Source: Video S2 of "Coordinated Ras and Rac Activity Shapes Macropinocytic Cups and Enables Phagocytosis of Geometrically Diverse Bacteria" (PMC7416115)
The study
The authors work with the amoeba Dictyostelium discoideum, which takes up fluid by macropinocytosis and particles by phagocytosis. They study RGBARG, a previously unstudied protein with RCC1, RhoGEF, BAR and RasGAP domains, and ask where it is in the cell and what it does during uptake.

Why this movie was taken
It is part of the first description of the protein in live cells, here with yeast as the particle. The cells are RGBARG knockout amoebae (made in the axenic Ax2 laboratory strain) expressing full-length RGBARG fused to GFP (green). The target is a budded yeast (Saccharomyces cerevisiae) labelled with TRITC (shown orange). Single panel, fluorescence confocal time-lapse; the exact microscope for this movie is not stated. The printed clock runs from 0 to 160 s over 33 frames, so about 5 s apart. The length of the scale bar is not printed; bars in the matching figure are 5 µm.

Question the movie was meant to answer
Where in the cell is RGBARG-GFP while the amoeba interacts with a yeast particle, and does its distribution change over time?

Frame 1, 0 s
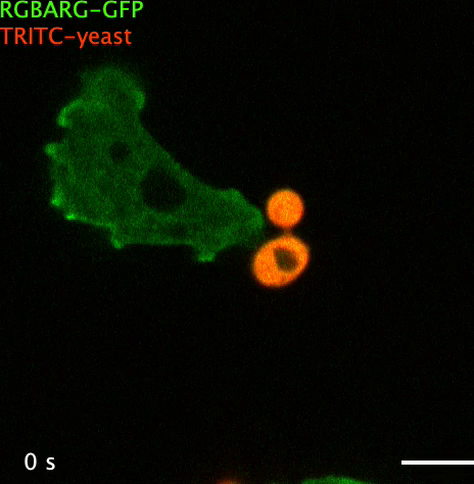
The amoeba is at the start of an encounter with a budded yeast, and RGBARG is not yet gathered into a cup around it. Dictyostelium engulfs particles by pushing an actin-driven rim of membrane around them. In other work on its cups, active Ras, PIP3 and active Rac overlap across the cup interior, while the actin activator SCAR/WAVE, which acts downstream of Rac, forms a narrow ring at the rim (PMC5154761). RGBARG carries a RhoGEF domain that could activate Rac-family GTPases, a RasGAP domain that could switch Ras off, and a BAR domain that could bind curved membrane. One protein might therefore link protrusion to Ras restriction, and where it sits during uptake tests that idea. Because the cell lacks its own RGBARG, the GFP fusion is the only full-length copy.

Most RGBARG-GFP is now cytosolic, filling the cell but excluded from two rounded compartments, vacuoles or possibly the nucleus. A smaller pool is concentrated at the cortex, in short projections and curved ruffle edges, mostly on the side away from the yeast, so the protein reaches protruding membrane without a particle. The end facing the yeast lies close to the bud and neck with only slight enrichment. The yeast's narrow neck makes it a demanding target, since a cup must follow both convex lobes and the concave waist.

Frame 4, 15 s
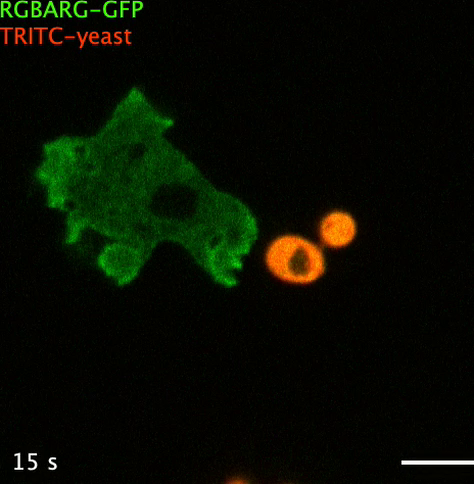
The amoeba is remodelling the end that faces the yeast into an RGBARG-rich protrusive front, but it has not begun to engulf. At 5 s that end, still blunt and only faintly enriched, lay almost against the bud. By 10 s the two have parted by about a third of the mother lobe's width, so any first touch did not hold. Meanwhile RGBARG-GFP gathers along the edge and in a spike beside it, and by 15 s these have become a forked, ruffled lobe. Recruitment within seconds fits a cytosolic pool binding newly protruding membrane, where the RhoGEF domain could support Rac-driven actin assembly, though actin is not shown.

The protein is not reserved for the yeast side: RGBARG also marks ruffles at the far end and the rim of a rounded side lobe, perhaps a macropinocytic fold. Whether the yeast triggered the front is therefore open, though it builds up just after the near-contact.

Between 10 and 15 s the yeast swings round, so its larger mother lobe now faces the amoeba and the bud points away. A push by membrane outside this optical plane, or fluid movement, could explain this. A gap, narrower than at 10 s, still separates the two in this plane.

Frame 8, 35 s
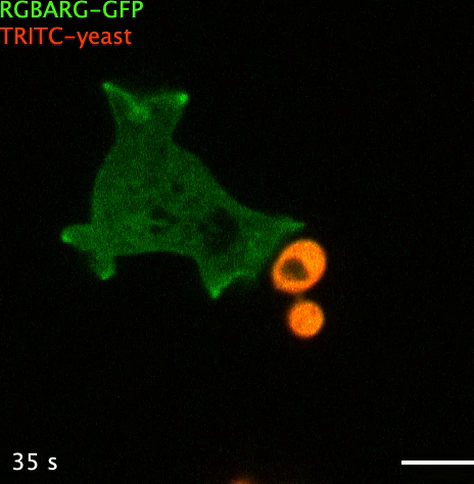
The amoeba has made contact with the mother lobe and is starting to shape its front around it, an early cup that covers only one side. By 25 s an RGBARG-rich arm reaches the lobe, leaving a concave pocket behind its tip. By 35 s cytoplasm has filled that pocket, the front follows the yeast's curve, and the arm's pointed tip extends along the lobe's flank. RGBARG-GFP is stronger at this tip than along the apposed membrane, where it is barely above cytosol. That is the pattern expected if it acts at a protruding rim, with its GEF domain perhaps supporting Rac there, but the cup is too incomplete to be sure.

The yeast keeps turning until 30 s, then holds still, probably because adhesion now anchors it; the bud and neck remain free.

RGBARG still marks tips away from the yeast, while the broad far-side ruffles have shrunk to a few narrow projections. Enrichment therefore follows protrusion generally and is not specific to yeast contact.

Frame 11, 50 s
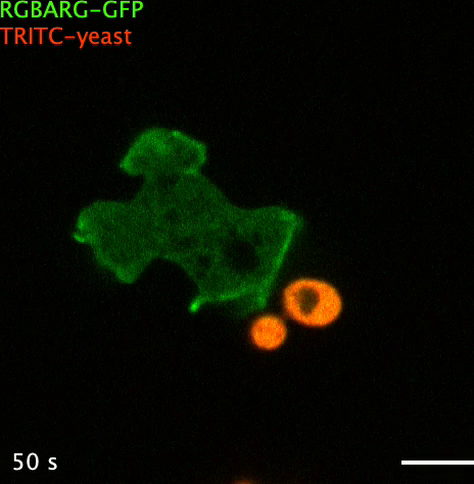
The amoeba abandons its one-sided cup and rebuilds the front, which loses its close fit along the mother lobe and now only approaches the yeast near its neck. By 40 s the arm along the mother lobe has stopped advancing and split into two blunt tips; by 45 s the front has drawn away from the lobe, and by 50 s it has flattened into a straight edge ending at a corner beside the neck. RGBARG-GFP, barely above cytosol along this membrane earlier, rises along most of the edge from 45 s, so it can line a broad stretch of cortex as well as tips. Fresh recruitment seems likely, though a fold turning edge-on to the optical plane would look similar.

The yeast slides along the front and, mostly after 45 s, swings its bud toward the amoeba. My earlier suggestion of firm anchoring was premature; contact is probably loose or pivoting, with membrane outside this plane perhaps pushing.

Away from the yeast, the far end spreads into a rounded lobe and the side projections merge into a broader one, both RGBARG-edged, so the cell is still protruding on several sides at once.

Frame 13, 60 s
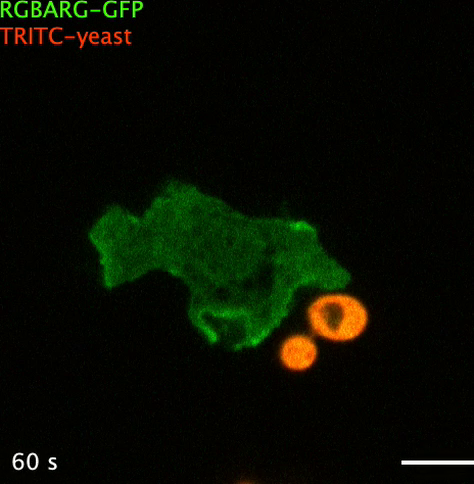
The amoeba renews its attempt at the mother lobe and, next to it, opens a separate pocket that holds no yeast. By 55 s a thin, dim sheet extends past the straight RGBARG-lined edge, with RGBARG concentrated at its tip. By 60 s cytoplasm fills the sheet and the line behind it is gone, leaving an arm over the mother lobe and a concave front facing it. The line lasting behind the sheet favours my earlier alternative, a fold partly outside this plane. RGBARG at the arm's tip has dropped from about 2.4 to 1.5 times cytosol, still enriched but less sharply, so strong tip enrichment is transient.

The empty pocket grows between the former spike and the corner near the bud. RGBARG lines its base and walls and is bright near both lips, resembling a macropinocytic cup, though closure is not visible.

The far-end lobe retracts and loses its RGBARG edge as the cell shifts toward the yeast. The yeast moves away with little rotation, probably pushed by the advancing front; it is still not enclosed.

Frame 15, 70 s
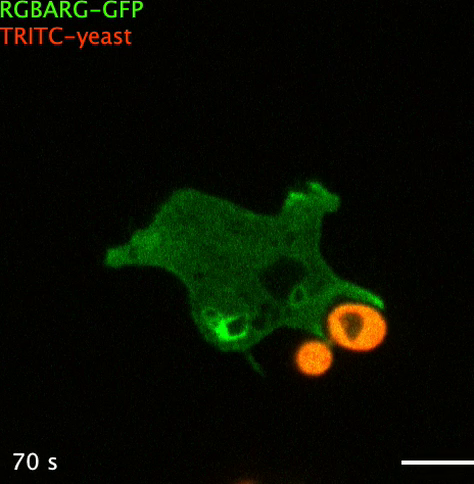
The amoeba now grips the mother lobe with a two-sided cup, while the nearby empty pocket closes in this plane. At 65 s a narrow, RGBARG-edged pocket faces the mother lobe, with a bright lip near the yeast's neck. By 70 s the front fits the lobe closely: one thin arm runs along its outer flank and a short lip meets the neck. RGBARG is brightest toward the long arm's tip, moderate at the lip and weak at the cup base, strengthening the case for rim enrichment, where its GEF domain could support Rac-driven extension.

Just behind the cup, a small RGBARG-edged ring now lies within cytoplasm, probably fluid pinched off from the 65 s pocket. The empty pocket's mouth is sealed by 65 s; by 70 s it has shrunk to rings with an intense RGBARG patch between them, consistent with macropinosome formation. RGBARG therefore can remain after apparent closure, although folded membranes could add to the brightness, and connections outside this plane remain possible.

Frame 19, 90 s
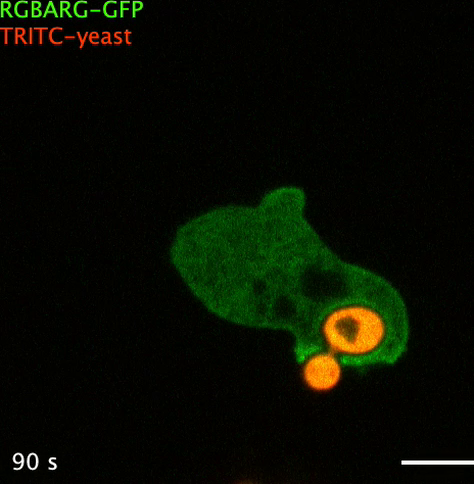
The amoeba wraps the mother lobe completely in this plane, but the cup is still open where the yeast's neck leads out to the bud. The outer arm sweeps around the lobe by 80 s, with RGBARG brightest at its tip at 75 s and a forked tip at 80 s. By 80 s an RGBARG patch also sits under the lobe beside the neck, probably the rim arriving from outside this plane. By 85 s arm and patch form one line, and by 90 s RGBARG lies on both sides of the neck, with one lip starting along the bud.

RGBARG now marks two zones: the advancing rim at roughly 2.5-3.5 times cytosol, and the cup wall around the mother lobe at about 1.5 times. The wall signal builds after 70 s and is specific to the cup, because the edge of the large vacuole beside it shows none. Its GEF domain could sustain protrusion at the rim. If its RasGAP domain is active, RGBARG on the wall could also restrain Ras inside the cup rather than only at its border.

The bright patch between the macropinosome-like rings has mostly gone by 75 s, although a dark compartment is still there, so RGBARG probably leaves soon after closure. The small ring becomes a spot and vanishes by 80 s, though it could have exited the plane. The far end rounds up as the cell shifts toward the yeast.

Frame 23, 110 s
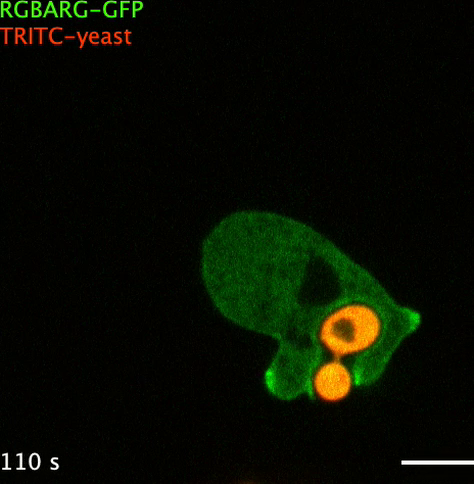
The amoeba carries its cup past the neck instead of closing there, and both lips now advance along the bud. At 90 s the lips pinched in close to the neck. By 105-110 s they have moved out onto the flanks of the bud, leaving small dark gaps beside the neck, so the cup now bridges the waist rather than hugging it. In other work with hourglass-shaped budded yeast, Dictyostelium cups can stall at the neck and then let go, sever the particle or continue to engulf it whole (PMC3022777); this cell is continuing, though the bud's far side is still open.

RGBARG-GFP moves with the lips: a compact spot shifts from the neck to the bud's flank on one side, and a thin, moderately marked tip follows the bud on the other. The cup wall around the mother lobe holds steady at about 1.5 times cytosol, so RGBARG stays in the cup interior while being strongest at the leading lip.

RGBARG is just as bright on protrusions not touching yeast: a projection that grows from 95 s beside the mother lobe, and the outer edge of the arm flanking the bud. Meanwhile the knob on the cell's opposite side collapses between 90 and 95 s, losing its RGBARG edge in the same interval, and is flat by 100 s.

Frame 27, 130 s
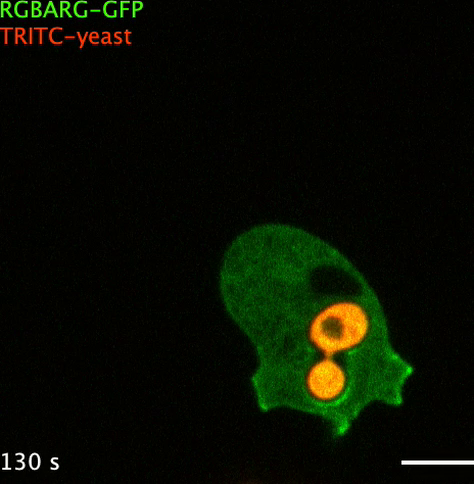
The amoeba finishes wrapping the yeast: its two lips meet over the bud's far pole, so both lobes are now inside in this plane. The lip on one flank does most of the final work, sweeping under the bud as a thin sheet between 115 and 120 s, while the opposite lip holds a compact RGBARG spot against the bud. By 125 s they meet, and by 130 s cytoplasm separates the bud from the outside. Scission, and closure outside this plane, cannot be confirmed.

The phagosome now loses RGBARG from its older membrane first. Around the mother lobe, RGBARG-GFP is still about 1.5 times cytosol at 120 s, weaker at 125 s as the lips meet, and no longer above cytosol at 130 s. Over the same seconds it rises to about twice cytosol along the bud's far pole and one flank, as an arc. The arc is probably former rim membrane that has not yet shed the protein. A signal tied to closure could release RGBARG, but gradual loss that happens to coincide is also possible.

Dark gaps persist beside the neck, so the enclosing membrane still bridges the waist. New RGBARG-tipped projections grow from the flank and, by 130 s, near the closure site, so protrusion continues after engulfment.

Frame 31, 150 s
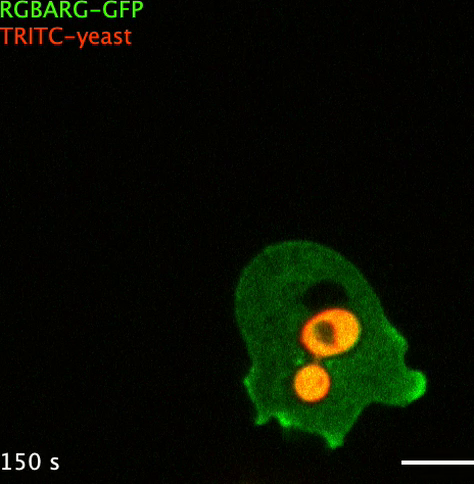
The amoeba now holds the yeast as an internal phagosome, and RGBARG has largely left its membrane. The arc on the bud's far pole is brightest at 135 s, above twice cytosol, and is shorter and dimmer but still clear at 140 s. At 145 s an intense patch appears beside the bud, near where the arc was, as the yeast swings sideways, and the rest of the pole is at cytosolic level. By 150 s the patch is gone and the yeast has swung back. The patch may be folded former rim membrane or a last burst of recruitment, much like the one at 70 s, though movement through the optical plane could contribute. This swing deep in cytoplasm suggests the phagosome has detached, without proving scission.

The dark gaps beside the neck shrink and are nearly gone by 150 s, leaving small RGBARG spots there. The phagosome membrane is probably tightening onto the waist as trapped fluid is lost.

RGBARG stays on the surface: a tipped projection near the closure site shoots out by 135 s and by 140 s has shrunk to a short base with only a thin, dim streak beyond it, while the flank builds an RGBARG-rich knob. RGBARG's loss is therefore local to the phagosome.

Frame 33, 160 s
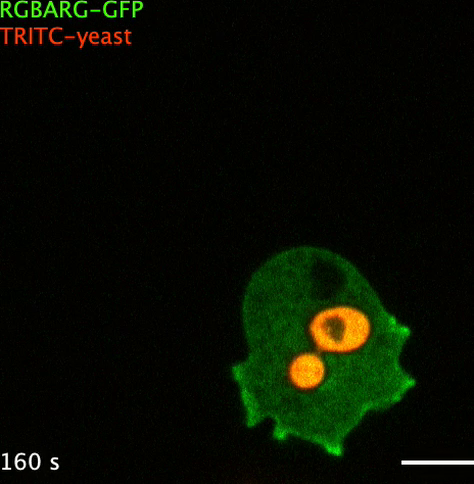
The amoeba has the whole yeast inside, and RGBARG is now back to near cytosolic level around it. The last small spots beside the neck fade at 155 s and are gone by 160 s, when the phagosome fits both lobes and the waist closely. The yeast also turns within the cytoplasm, again consistent with a detached phagosome.

The cell keeps RGBARG at its protruding surface. Between 150 and 155 s the flank knob pulls its tip back while its RGBARG edge falls from about three to two times cytosol, and by 160 s it has narrowed to a pointed, still RGBARG-marked corner. Loss and retraction fall in the same interval, so their order cannot be told and RGBARG could follow protrusion rather than sustain it. New tips sharpen on both flanks, while the smooth, rounded opposite end has little RGBARG, so the cell looks polarised.

Overall, RGBARG cycles between cytosol and protruding edges: it is strongest on the cup's lips, weaker in its interior, and leaves both around closure. Whether its GEF and GAP activities shape the cup cannot be judged from localisation alone.

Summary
The amoeba engulfs a budded yeast by driving a membrane rim around it, while RGBARG cycles between cytosol and protruding cortex. At 0 s most RGBARG-GFP is cytosolic, with some on ruffles and projections away from the yeast. The cell end nearly touches the bud at 5 s, then parts from it, and by 10-15 s RGBARG marks a new front there. A one-sided cup forms at 35 s and is abandoned by 50 s. A two-sided cup grips the mother lobe at 70 s, while a nearby empty pocket closes in this plane, probably forming a macropinosome. The rim wraps the mother lobe and reaches the neck by 90 s, continues along the bud, and meets over its far pole at 125-130 s. RGBARG is strongest on the advancing lips (about 2.5-3.5 times cytosol) and weaker but clear on the cup interior (about 1.5 times). The interior signal falls to cytosolic level as the lips meet, while an arc at the closure site stays bright to 140 s; by 160 s little remains around the yeast. Its RhoGEF domain could support Rac-driven extension and its RasGAP domain could restrain Ras, but neither activity was imaged.

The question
RGBARG-GFP is in the cytosol and at protruding edges, and its distribution does change. During uptake it concentrates at the cup's lips, with a second, weaker pool lining the interior around the mother lobe (75-120 s). At 130 s it has left that older membrane and lines the bud's far pole, and by 160 s it has left the phagosome but remains on surface projections. The movie clearly answers both location and change for this cell, in one optical plane. Interior enrichment is well supported, because the large vacuole's edge, and the rounded rear cortex from 95 s, stay close to cytosolic level. The stronger rim signal is less secure, because without a membrane marker folded membrane could add to it, and RGBARG also lines the broad front at 50 s. One cell cannot show generality, and localisation does not show function.

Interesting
1. The cup crosses the neck without closing there. Its lips pinch in at 90 s, then move onto the bud, leaving gaps beside the waist. Sustained RGBARG at the rim might help passage. The path is clear; the cause is a guess. Compare stalling and success on budded yeast in knockout, rescued and domain-mutant cells, in 3D.

2. RGBARG flares as compartments close: an intense patch between rings at 70 s is mostly gone by 75 s, and another beside the bud at 145 s is gone by 150 s. This could be recruitment to curved closing membrane or collapsed rim. Confidence is moderate for the flares, low for their cause. Fast volumetric imaging with a membrane marker and a fluid dye would separate these.

3. The cup interior sheds RGBARG as the lips meet: around the mother lobe it falls from about 1.5 times cytosol at 120 s to cytosolic level at 130 s, while the new membrane at the bud's pole stays near twice cytosol for another 10 s. Closure may trigger release, perhaps through loss of PIP3 or active Ras, with the rim emptying last. Confidence is good for the timing in this cell, low for the cause. Image RGBARG with PIP3 and active Ras reporters through closure, and test whether the domain mutants leave on time.

